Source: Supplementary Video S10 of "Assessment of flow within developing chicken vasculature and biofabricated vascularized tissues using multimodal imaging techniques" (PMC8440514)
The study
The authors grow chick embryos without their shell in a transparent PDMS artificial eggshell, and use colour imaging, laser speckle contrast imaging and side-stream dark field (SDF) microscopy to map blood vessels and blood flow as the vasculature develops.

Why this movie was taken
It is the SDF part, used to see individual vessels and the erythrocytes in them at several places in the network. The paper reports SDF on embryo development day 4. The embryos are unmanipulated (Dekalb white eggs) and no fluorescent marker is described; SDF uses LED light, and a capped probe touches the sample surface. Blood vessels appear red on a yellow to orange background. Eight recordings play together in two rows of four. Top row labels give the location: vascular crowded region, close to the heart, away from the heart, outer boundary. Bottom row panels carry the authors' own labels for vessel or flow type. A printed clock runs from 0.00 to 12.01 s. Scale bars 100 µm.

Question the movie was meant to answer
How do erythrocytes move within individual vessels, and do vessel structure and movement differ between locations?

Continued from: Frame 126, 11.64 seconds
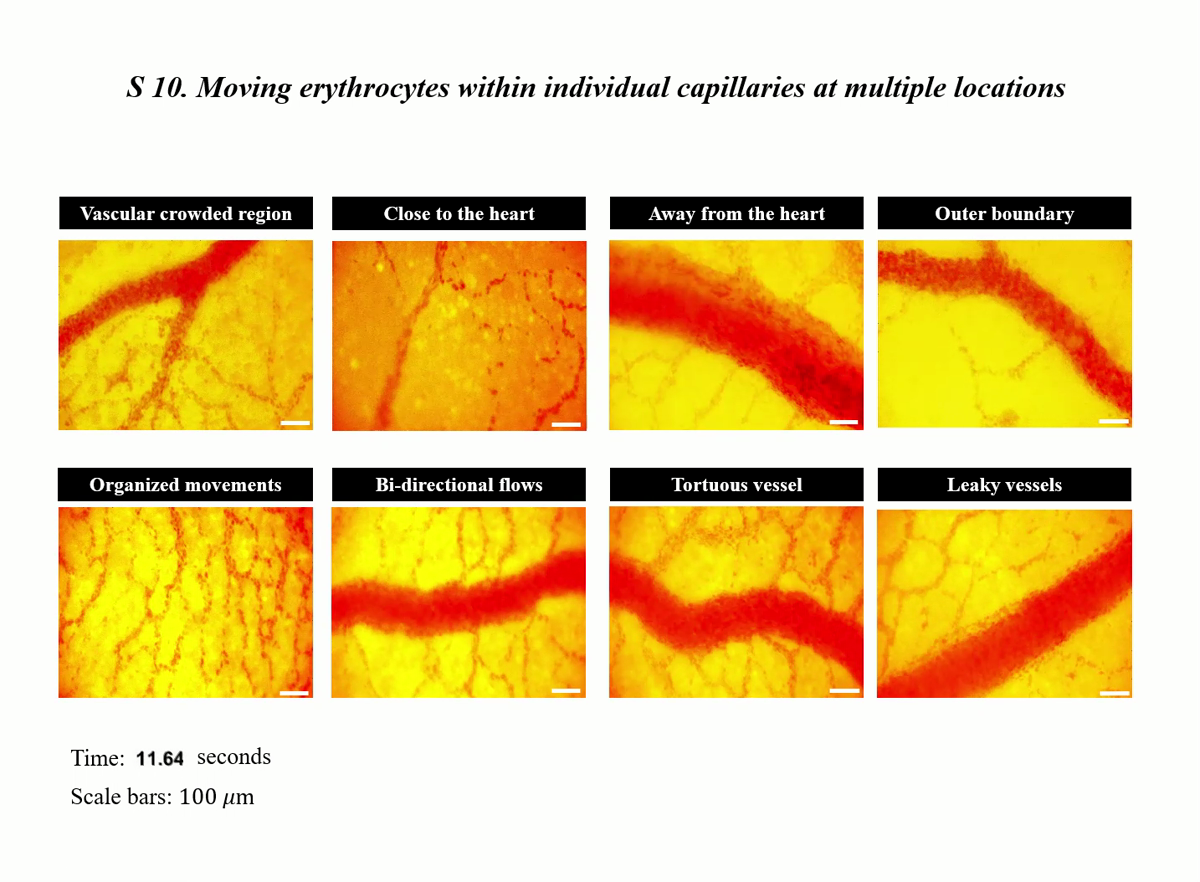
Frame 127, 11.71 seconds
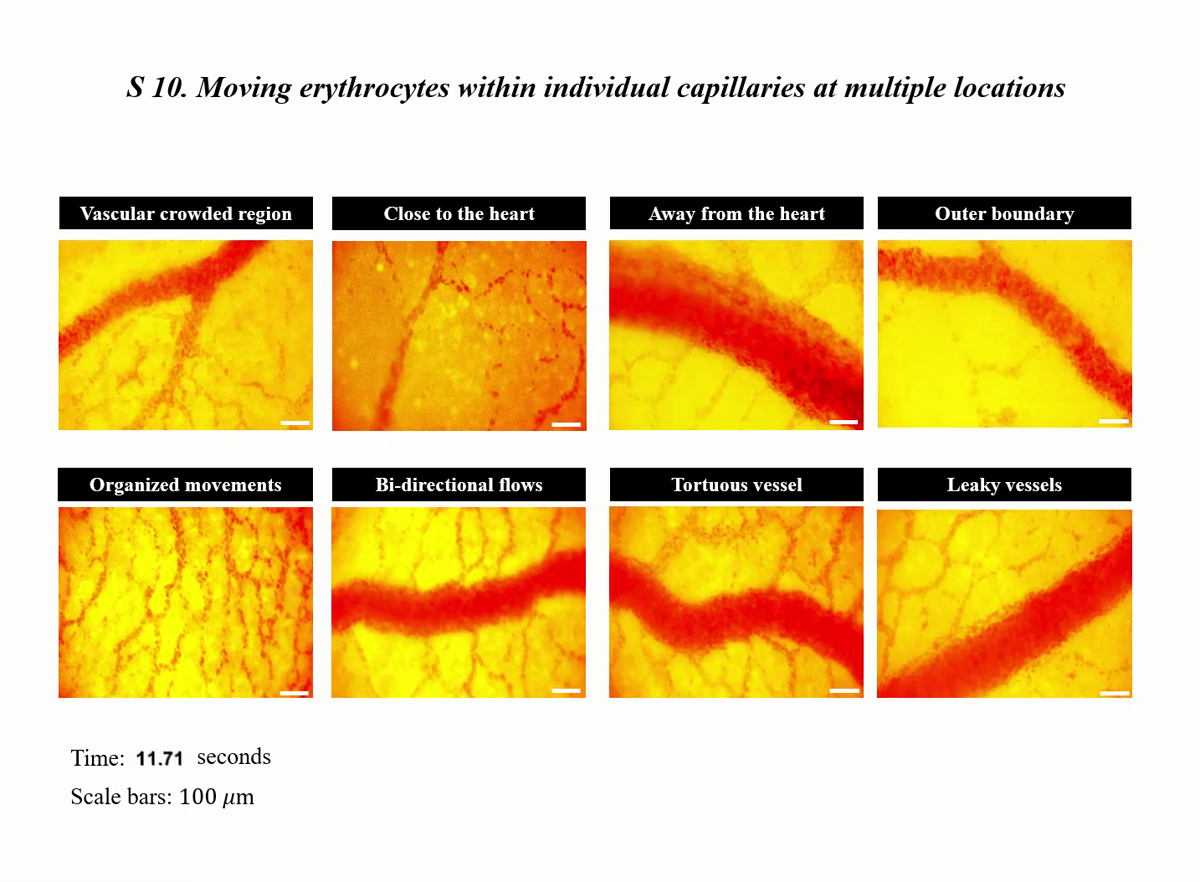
Blood flow in the crowded region and at the outer boundary hasn't visibly changed; both recordings start over at this moment. In the crowded region, the trunk, its junction and the side branch jump together by about 40 µm, back to the positions of the held image at 0.00 s. The trunk's paleness and the blurred capillaries belong to that softer opening image. The outer-boundary trunk and its side capillaries pale together for the same reason, so the trunk has not lost erythrocytes. The 40 µm jump also shows that the tissue or probe had drifted slowly by that much over the preceding seconds.

In the plexus, the recording is unbroken, and beaded files continue along their paths in small steps. Near the heart, the slender vessel's upper column looks a little more broken and the side-branch cells are crisp, compatible with a slower instant in a vessel whose load varies little. The streaked stream away from the heart persists, and the "leaky" vessel shows no escaping cells.

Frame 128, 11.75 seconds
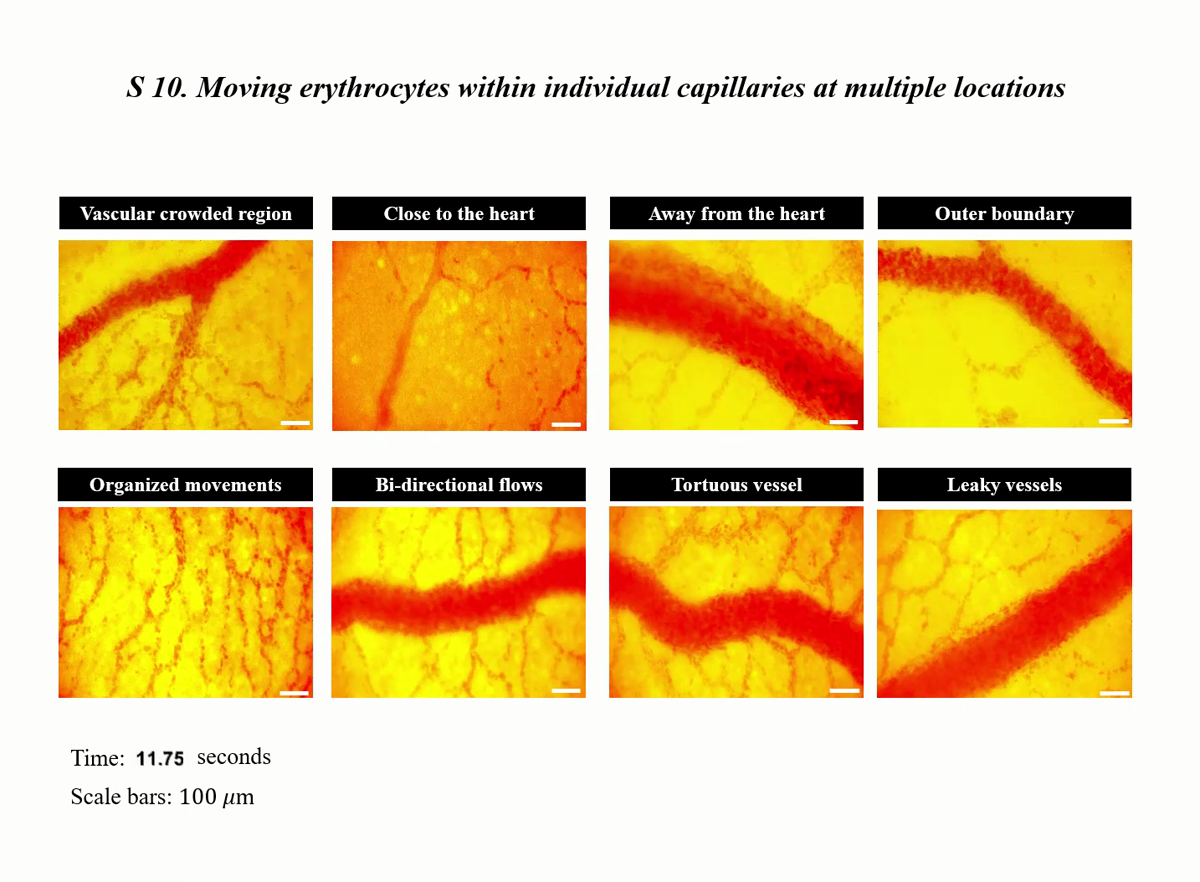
The blood supply near the heart did not change between these two views; the recording there starts over. The slender vessel's broken column is replaced by the smooth, low-contrast opening image held at 0.00 s, and the clumps in the fine branches fade to faint lines with the tissue around them. Genuine refilling of several hundred micrometres in 0.04 s would also need implausibly fast flow. Its smoothness here says nothing about cell supply.

In the crowded region and at the outer boundary, the trunks and fine capillaries darken together as their restarted recordings regain contrast. The erythrocytes in them need not have increased. The crowded trunk stays at its jumped position because the slow drift has begun again from the start.

The plexus, whose recording is still unbroken, keeps its parallel files of erythrocytes moving the same way. Away from the heart, the dense and paler streams keep their sides. The "leaky" vessel shows no spreading cloud.

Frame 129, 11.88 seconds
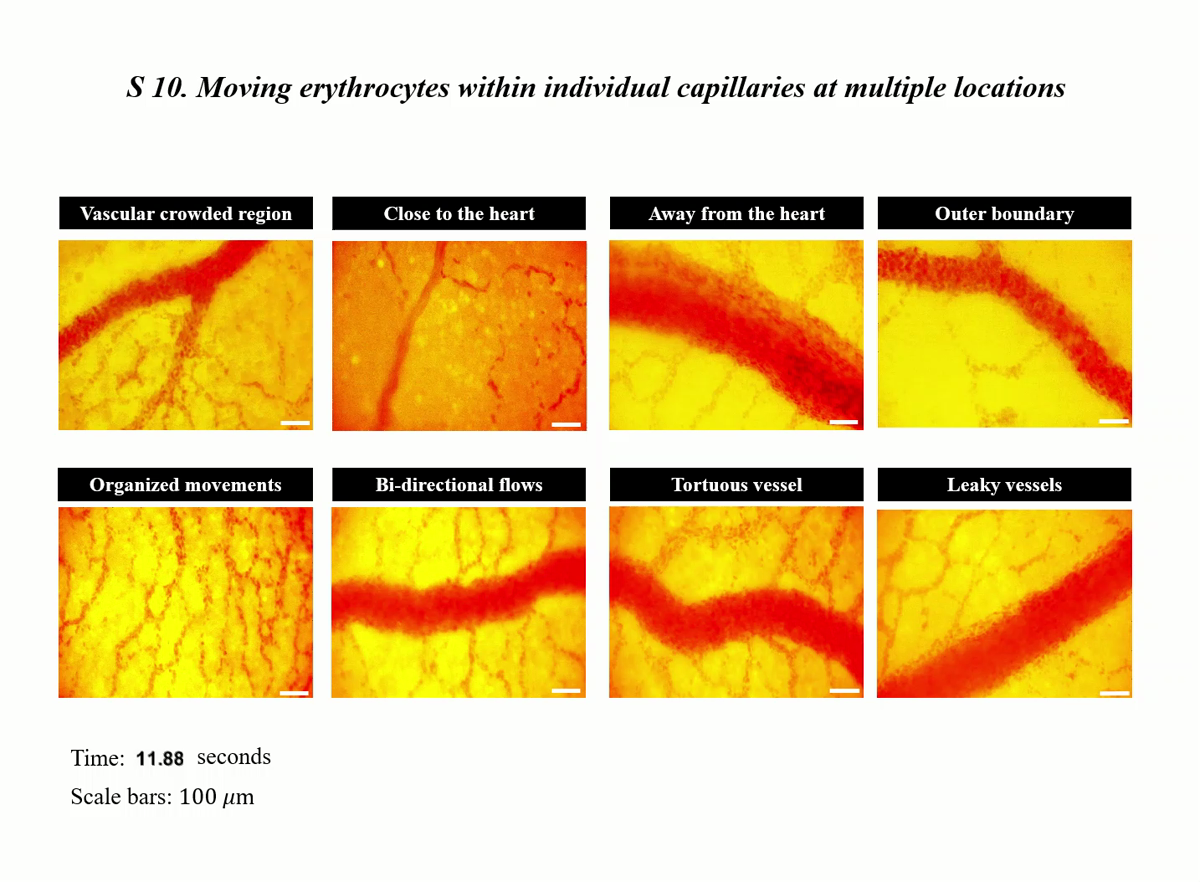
Near the heart, erythrocytes in the slender vessel and its side branches now look smeared together, probably because they are moving fast. The recording has regained contrast after starting over, yet the slender column stays smooth and cells in the nearest side branch are drawn out into short lines instead of crisp beads. A focus change alone would not leave the tissue spots this distinct. Smoothness therefore need not mean a fuller vessel: the lower column's load stays within its usual range. In this field, grain in the slender vessel and in its connected branches rises and falls together, as shared pulses in speed would make it do, although the rhythm is too weakly resolved to give a heart rate.

Away from the heart, streaks persist in the paler stream beside the dense band. In the field labelled bidirectional, the whole view is shifting by tens of micrometres, so a smoother column there could reflect movement. The plexus keeps its parallel files, and no erythrocyte cloud grows beside the "leaky" vessel.

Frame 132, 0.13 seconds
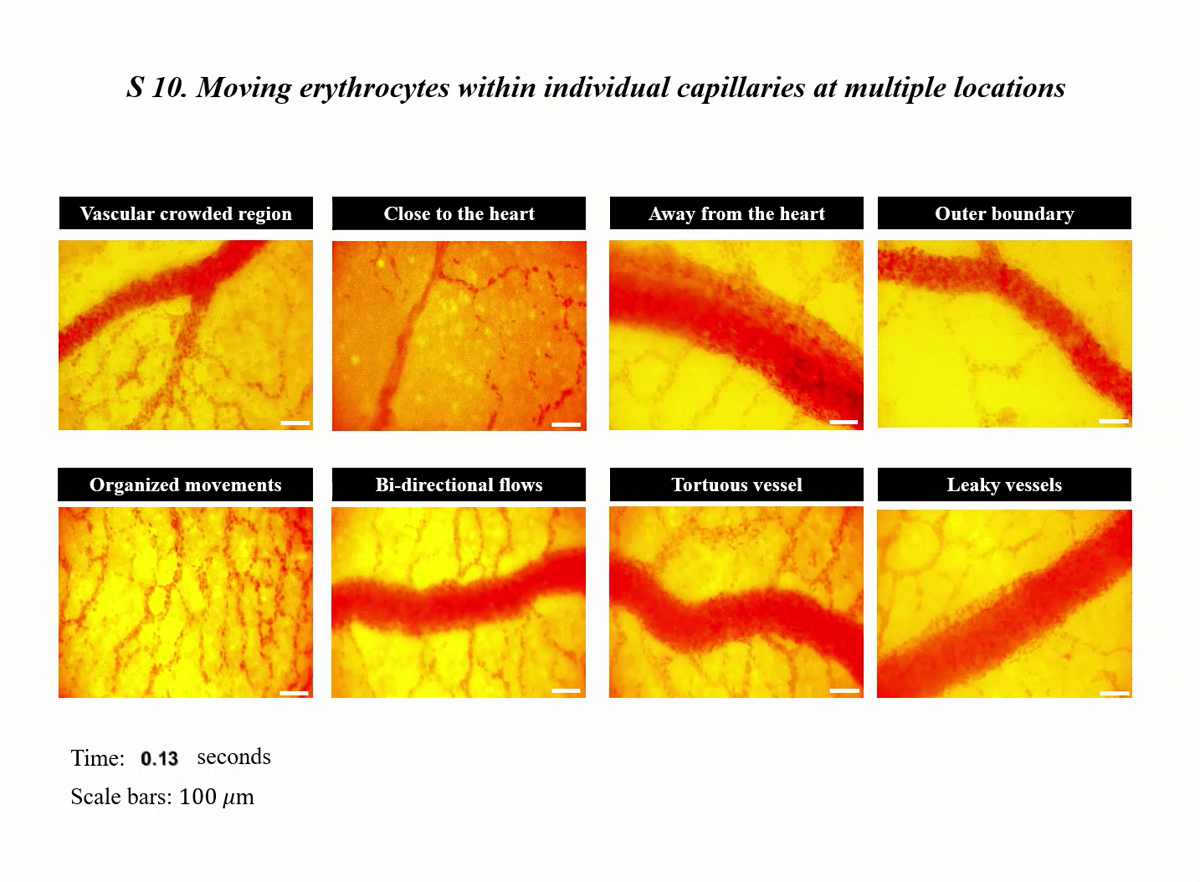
Near the heart, the circulation exchanges the cells in view almost completely between moments. From 0.07 to 0.13 s, the slender vessel's upper stretch goes from broken to nearly continuous and the side branch gains a longer beaded file, while the lower column keeps its load. The clock has reset to the start, but this field's recording started over earlier, so these two views belong to one continuous stretch. Cells moving quickly past irregular gaps would produce such changes without altered sharing at the junction.

The "leaky" vessel's recording starts over at 0.13 s. Its trunk jumps by about 70 µm, undoing a slow drift of the field, and its capillaries return to the softer opening image, so the altered edge has no biological meaning. Cells still line that edge without a spreading cloud.

The plexus continues unbroken, with files moving one way. Away from the heart, the paler stream becomes easier to resolve into cells by 0.13 s while the dense band stays beside it, consistent with a slower moment.

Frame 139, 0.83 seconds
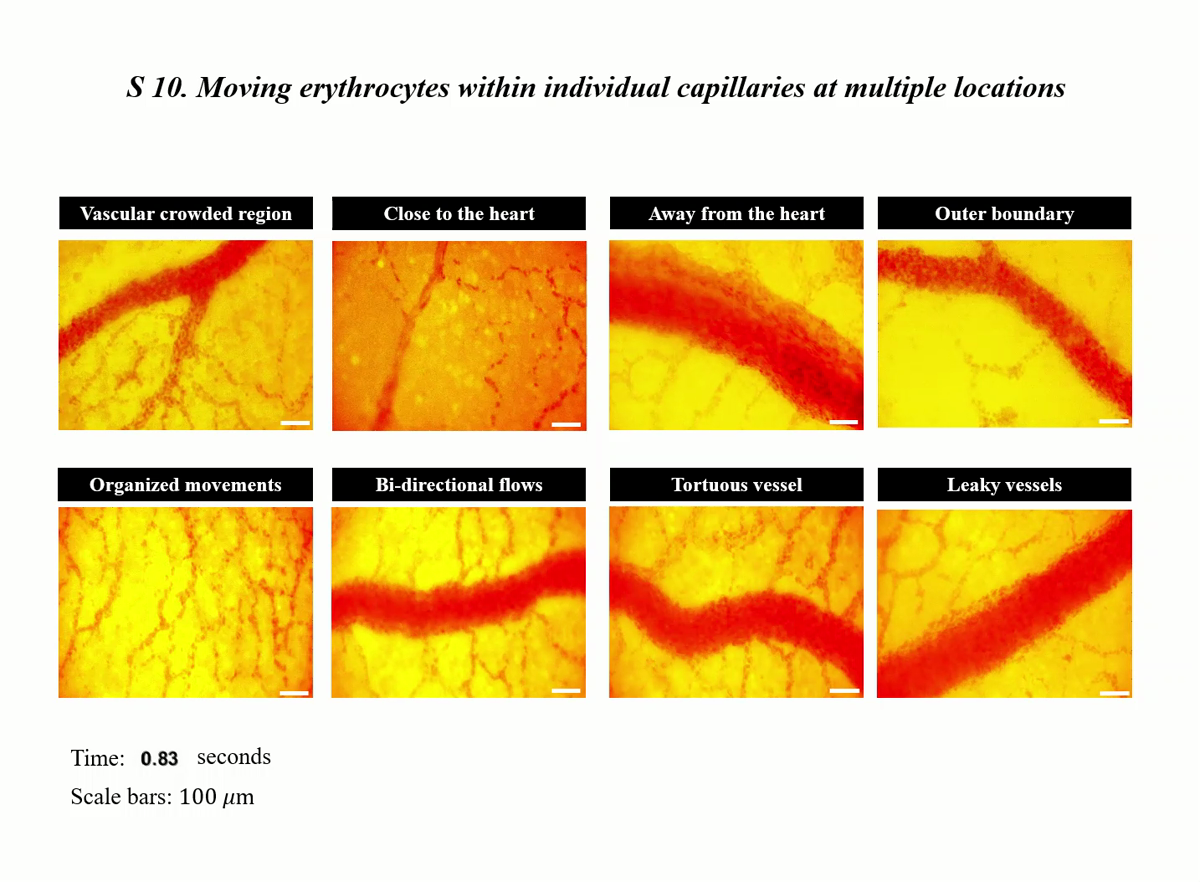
The trunk away from the heart varies in flow speed, but not with a rhythm that can be read here. Its paler stream goes from resolvable erythrocytes at 0.13 s to wall-parallel streaks by about 0.33 s and then stays mostly streaked to 0.83 s. One clear smoothing fits a passing surge, but gives no rate. The dense stream keeps its side, and both move the same way.

Near the heart, the side branch's beaded file breaks into scattered cells and the slender vessel remains patchy, while cells there continue to be replaced between views. At 0.83 s this repeats footage already seen at about 0.80 s.

The plexus recording starts over at 0.83 s: its pattern jumps by about 60 µm and pales, undoing a slow drift of the field, so its capillaries have not drained. The tortuous vessel's recording starts over at about 0.70 s, so its brief paling isn't loss of cells. Beside the "leaky" vessel, capillaries sharpen without any cloud. In the crowded region, the side branch still moves in holds and jumps.

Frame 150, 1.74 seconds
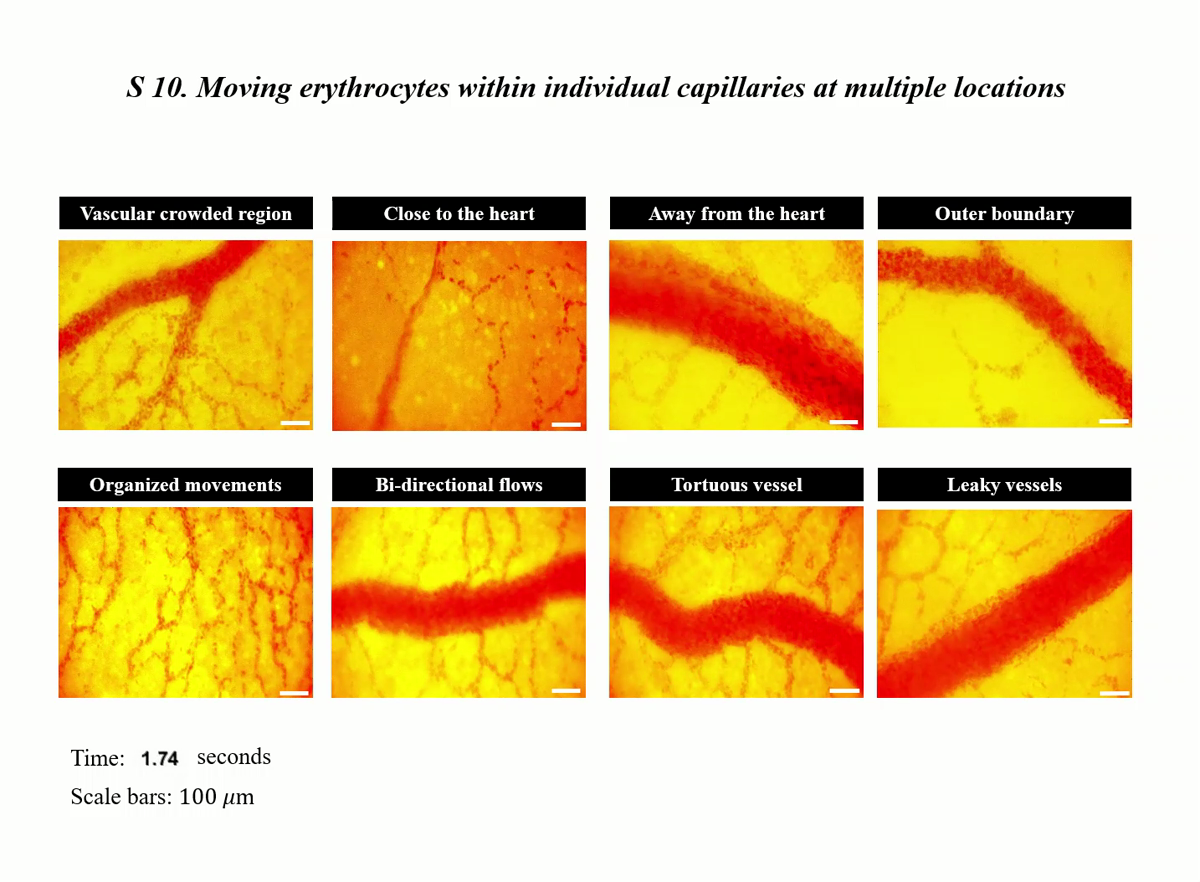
The same pulsed and steady flows continue. In the crowded region, side-branch erythrocytes jump at about 1.3–1.4 s after a hold, while the finer channels beyond them advance gradually away from the branch. The arterial pulse is therefore probably damped by the time blood reaches the capillaries.

Near the heart, the side branch carries a longer beaded file than at 0.83 s, and the slender vessel's upper column looks narrower and more even. The lower column's load is little changed and the cells in view have been exchanged many times, so this comparison can't show that supply shifted toward the branch. A thinner column need not mean constriction either, because SDF shows cells and not the wall.

The plexus files darken along unchanged paths together with the surrounding tissue as that recording regains contrast; their cells keep moving one way. The field labelled bidirectional jumps by about 30 µm at 0.93 s as its recording starts over. Its capillaries on both sides still empty into the large vessel. The tortuous vessel keeps its bends, and the "leaky" vessel shows no spreading erythrocyte cloud.

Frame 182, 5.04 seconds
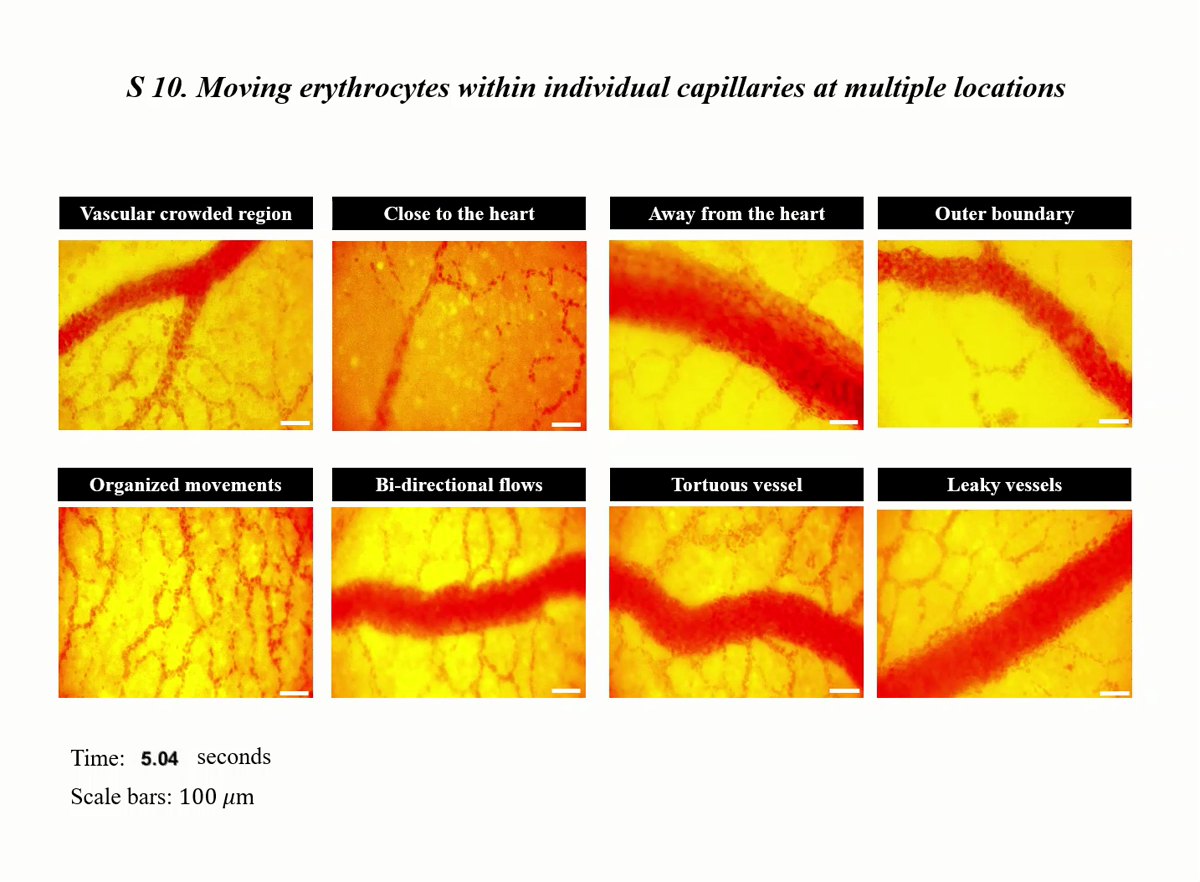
The crowded region's side branch keeps receiving blood in surges, with jumps near 1.9–2.1, 2.4–2.6, 3.0–3.4, 3.9, 4.3–4.4 and 4.7 s and near-holds between several of them. Spacing of about 0.5–0.6 s again suggests heartbeats. This stretch replays the first pass of the clock, so it confirms the earlier reading without being independent evidence.

Near the heart, the fine branch that carried a long beaded file at 1.74 s holds fewer visible cells at 5.04 s, and the slender vessel's upper column is pale and broken. Both vary this much from one view to the next, while the lower slender column's load stays nearly constant, so two snapshots don't show a lasting diversion of blood.

At the outer boundary, trunk cells stream past while a small cell cluster on the capillary side keeps almost the same pattern. Its cells may be stalled in a blind or poorly perfused sprout, beside capillaries whose cells creep at only about 10 µm/s. Away from the heart, the dense and paler streams run side by side. Capillaries on both sides of the vessel labelled bidirectional still empty into it, and the "leaky" vessel shows no spreading cloud.

